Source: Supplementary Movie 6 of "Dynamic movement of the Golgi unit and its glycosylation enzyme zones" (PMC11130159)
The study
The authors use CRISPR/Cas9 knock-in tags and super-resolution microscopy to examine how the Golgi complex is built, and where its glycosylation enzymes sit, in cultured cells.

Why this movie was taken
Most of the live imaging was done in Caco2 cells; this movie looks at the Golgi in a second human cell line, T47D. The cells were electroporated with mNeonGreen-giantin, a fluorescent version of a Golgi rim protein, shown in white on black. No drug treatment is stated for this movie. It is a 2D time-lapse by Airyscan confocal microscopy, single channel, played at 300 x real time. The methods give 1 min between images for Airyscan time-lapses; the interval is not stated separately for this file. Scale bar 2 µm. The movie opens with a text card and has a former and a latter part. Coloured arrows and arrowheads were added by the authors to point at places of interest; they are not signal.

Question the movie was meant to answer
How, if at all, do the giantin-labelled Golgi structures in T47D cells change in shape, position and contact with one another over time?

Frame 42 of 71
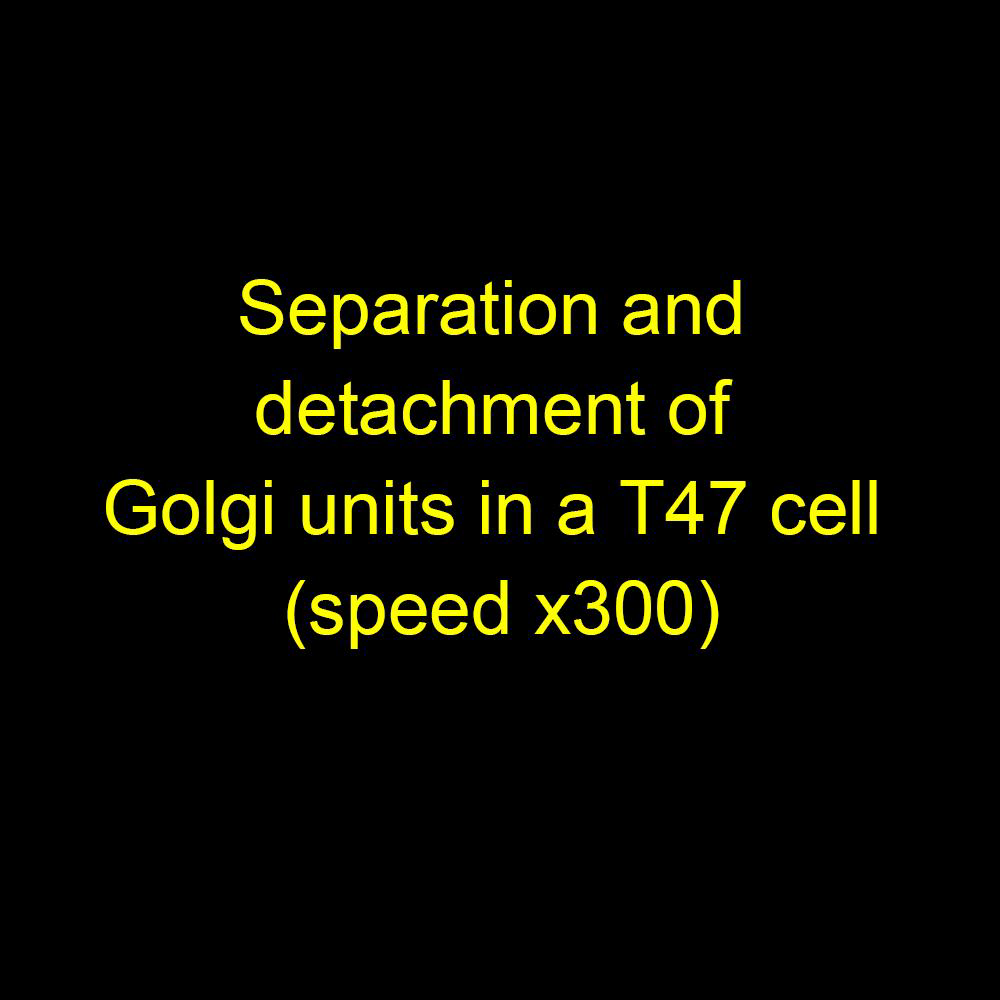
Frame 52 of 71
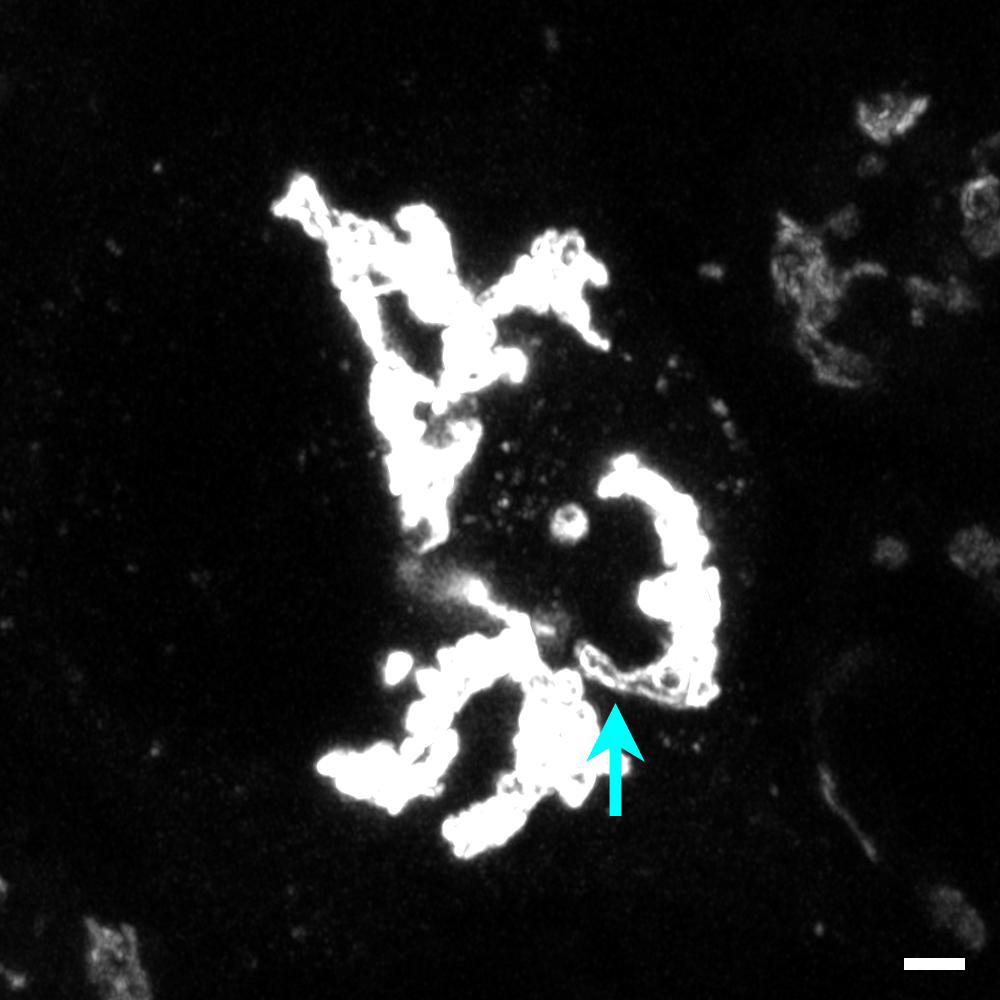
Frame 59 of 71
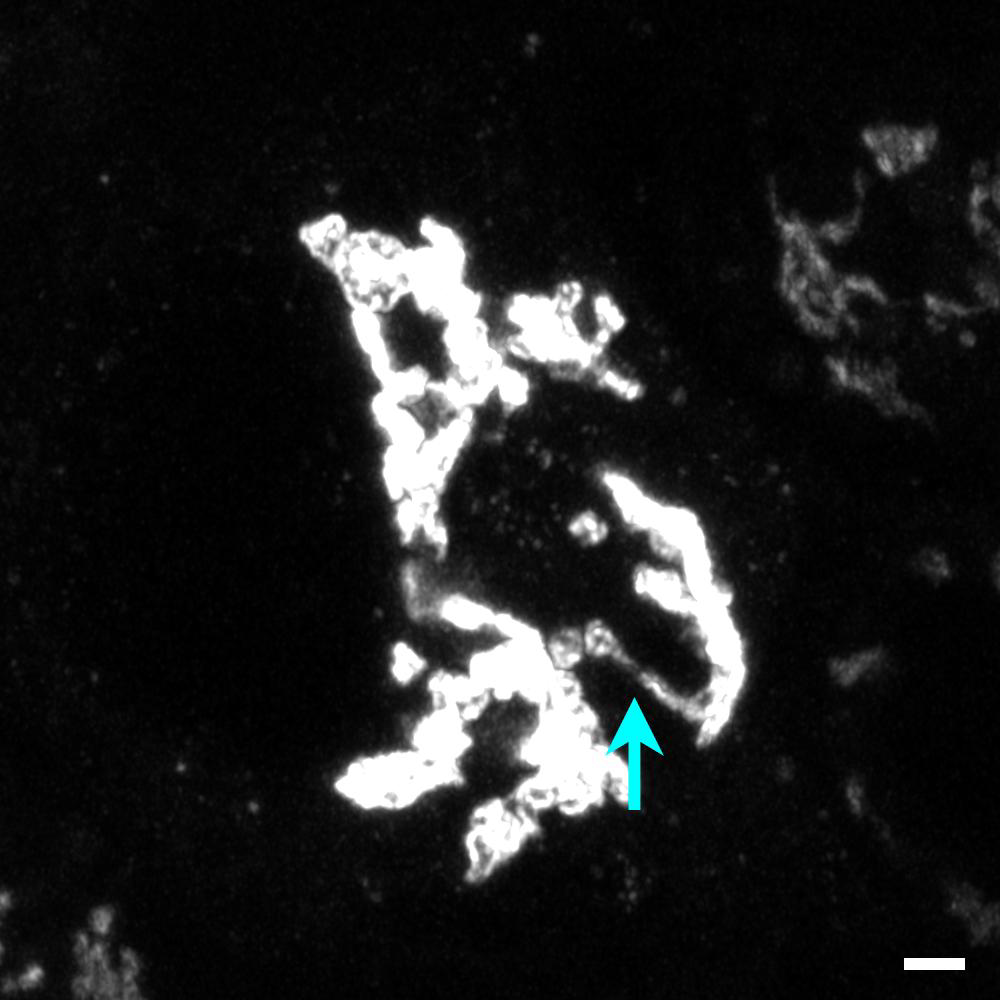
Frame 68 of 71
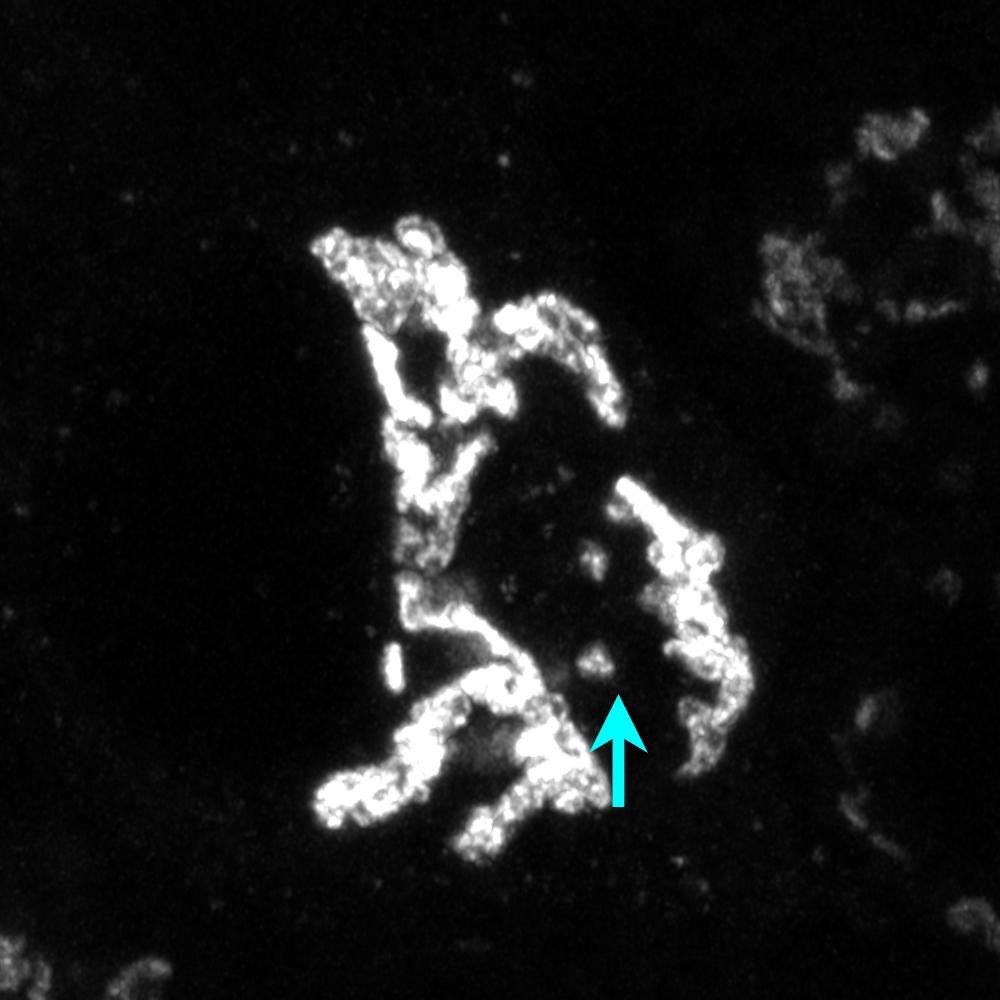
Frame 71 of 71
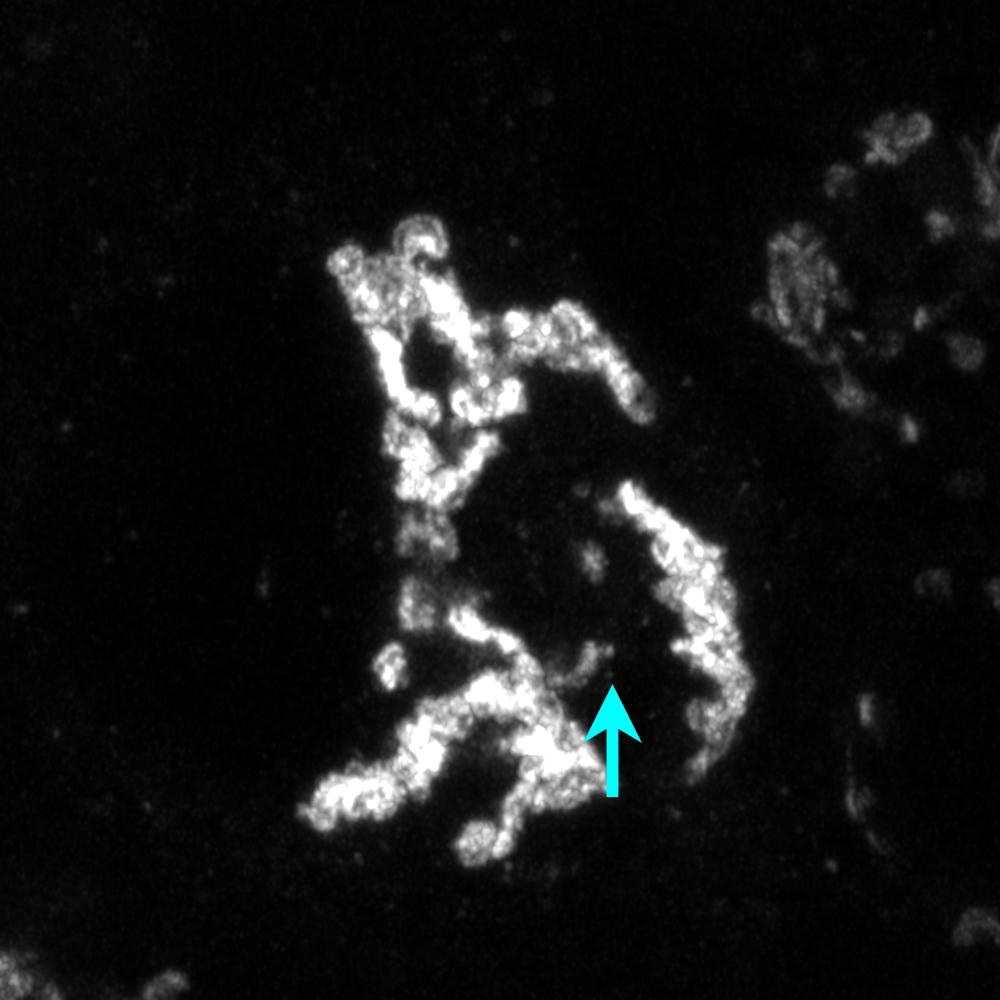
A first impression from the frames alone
The arm tip meets a new partner before its old link breaks: a possible hand-off of a Golgi unit between bodies. Frames 57-59 show the arm tip rounding up beside a small ring next to the lower body. By 61-63 the outlines of bulb and ring run together while the strand to the crescent is still intact. Only by frame 65 is the strand broken, and by 71 a faint bent process leads from the freed unit toward the lower body. The order is contact with the recipient, then release from the donor. Inference: a tether or pull at the new site may promote cutting of the old neck, so separation and attachment could be one coupled exchange. The ring fades at 67-69 and the last link is dim, so the final transfer is not shown.

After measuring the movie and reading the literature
A Golgi arm touches a neighbour before snapping
In one cell a Golgi arm lay against a neighbouring Golgi piece a few minutes before its link to its parent snapped, but the link had already thinned and the freed piece soon stood alone; in one other event, in a different cell of the same study, an arm did appear to pass from one body to another.

The tests that would show coupling could not be run: there is no depth information, no transfer marker and too few events for a chance rate. The count I do have speaks against a general rule: of 8 separations classified, 1 is a clear hand-off, 1 (this finding) is incomplete, and 6 show no third partner. These were selected crops, not a full census.

The Golgi of these cells is a set of rimmed bodies joined by thin arms that form and break. In the T47D event the reported order is real. The bulb at the arm's tip and a ring beside the lower body are divided by a dark slit at frames 57-58 (valley 58-61) and run together from 59-60 (116-155). The strand to the crescent is continuous at 63 (58) and broken at 64 (16), whichever arrow mask is used. Merging in projection comes 4-5 frames before the break.

The coupling is not supported. The partner was not new: the tip already abutted the ring or lower body at 53-55 and withdrew. The neck first fell, from 179 to 70, by frame 57, when the slit was clear. Against my reading, it recovered partly at 58 (106) and was lowest during the merge (46-62), so help with the final cut cannot be excluded. After the break bulb and ring stay partly joined at 64-67 (73-120), the bulb stands alone at 68-69 (26-35), and a faint process reaches toward the lower body at 70-71. No lasting transfer is shown. Overlap at different depths remains open; a reviewer raised the same limit.

Movie 7, with endogenous golgin84, holds a better case. An arm separate from its neighbour (0-7, frames 30-37) joins it at 38. The donor link, 65-93 until then, drops to 10 one frame later, re-forms at 42-44, and is gone by 47, while the arm stays with the recipient (99-148). The re-forming, and dips in the recipient link at 39 and 42, mean the first drop may be out-of-plane movement. Order and final ownership are seen; cause is not tested.

The authors mark attachment and detachment on that arm but do not discuss exchange in the passages read. The nearest review opened describes donor tubules fusing with acceptor stacks, and separate cutting by BARS. What is left as new is one event in which the donor link was then lost. Chance attachment and detachment best explains the T47D event.

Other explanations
(a) Coupled hand-off: tethering at the new site helps cut the old neck. About 15% for the main movie. For: order; neck at its lowest during the merge; Movie 7's donor link falls one frame after contact. Against: first thinning before the merge, bulb and ring parting at 68-69, 6 of 8 separations without a partner, donor link in Movie 7 re-forming after contact.
(b) Overlap at different depths, bulb and ring never touching. About 15%. For: single plane; ring diffuse and dimmer while the bulb stays bright; a second hazy disc above the merged shape at 61; a reviewer raised the 2D, one-marker limit. Against: outlines stay joined over many frames while both move.
(c) Strand moved out of focus rather than breaking (about 5%, a separate question, not in the sum). Against: two blunt ends move apart at 64-67; the authors also call it separation and detachment.
(d) Display saturation or bleaching producing the merge: unlikely. Fading is monotonic, the valley rises then falls.

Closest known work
PMC11130159 (source, opened): same events named one by one; no statement on order of contact and release in the passages read. Nearest other paper opened: PMC9263219 (review): ribbon is a dynamic equilibrium of forming and cutting tubules; GRASP-coated tubules extend from 'donor' stacks and fuse with 'acceptor' stacks; BARS cuts links, regulation unknown. Same: donor tubule reaching acceptor. Left as new: only that, in 1 event, the donor link was then lost and the arm stayed with the acceptor. PMC6713163 (review, opened): tubular-bridge and linker-compartment models; dynamic links, no hand-off in the passages read. PMC6732663 and PMC3605407 (giantin and stack interconnections or organisation; abstracts only): no live exchange in the abstract excerpt. PMC10981662 (fission via contact with an added membrane; abstract only): contact can aid fission in another system.

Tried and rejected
Bottleneck from bulb to lower body: confused by the saturated body and the ring between them, not used. Sharpness score for ring versus bulb: too variable to prove defocus. Automatic isolated unit as bleaching reference: one missing frame, rough check only. First strand measure replaced by a check. Not run: chance rate of contact before break (too few events, 2D), 3D depth of bulb and ring (no z data), transfer of content (one marker). Events in other movies were judged by eye from selected crops; 8 is not an exhaustive sample. Seeds placed by eye. Literature: five searches, limited, no direct precedent.

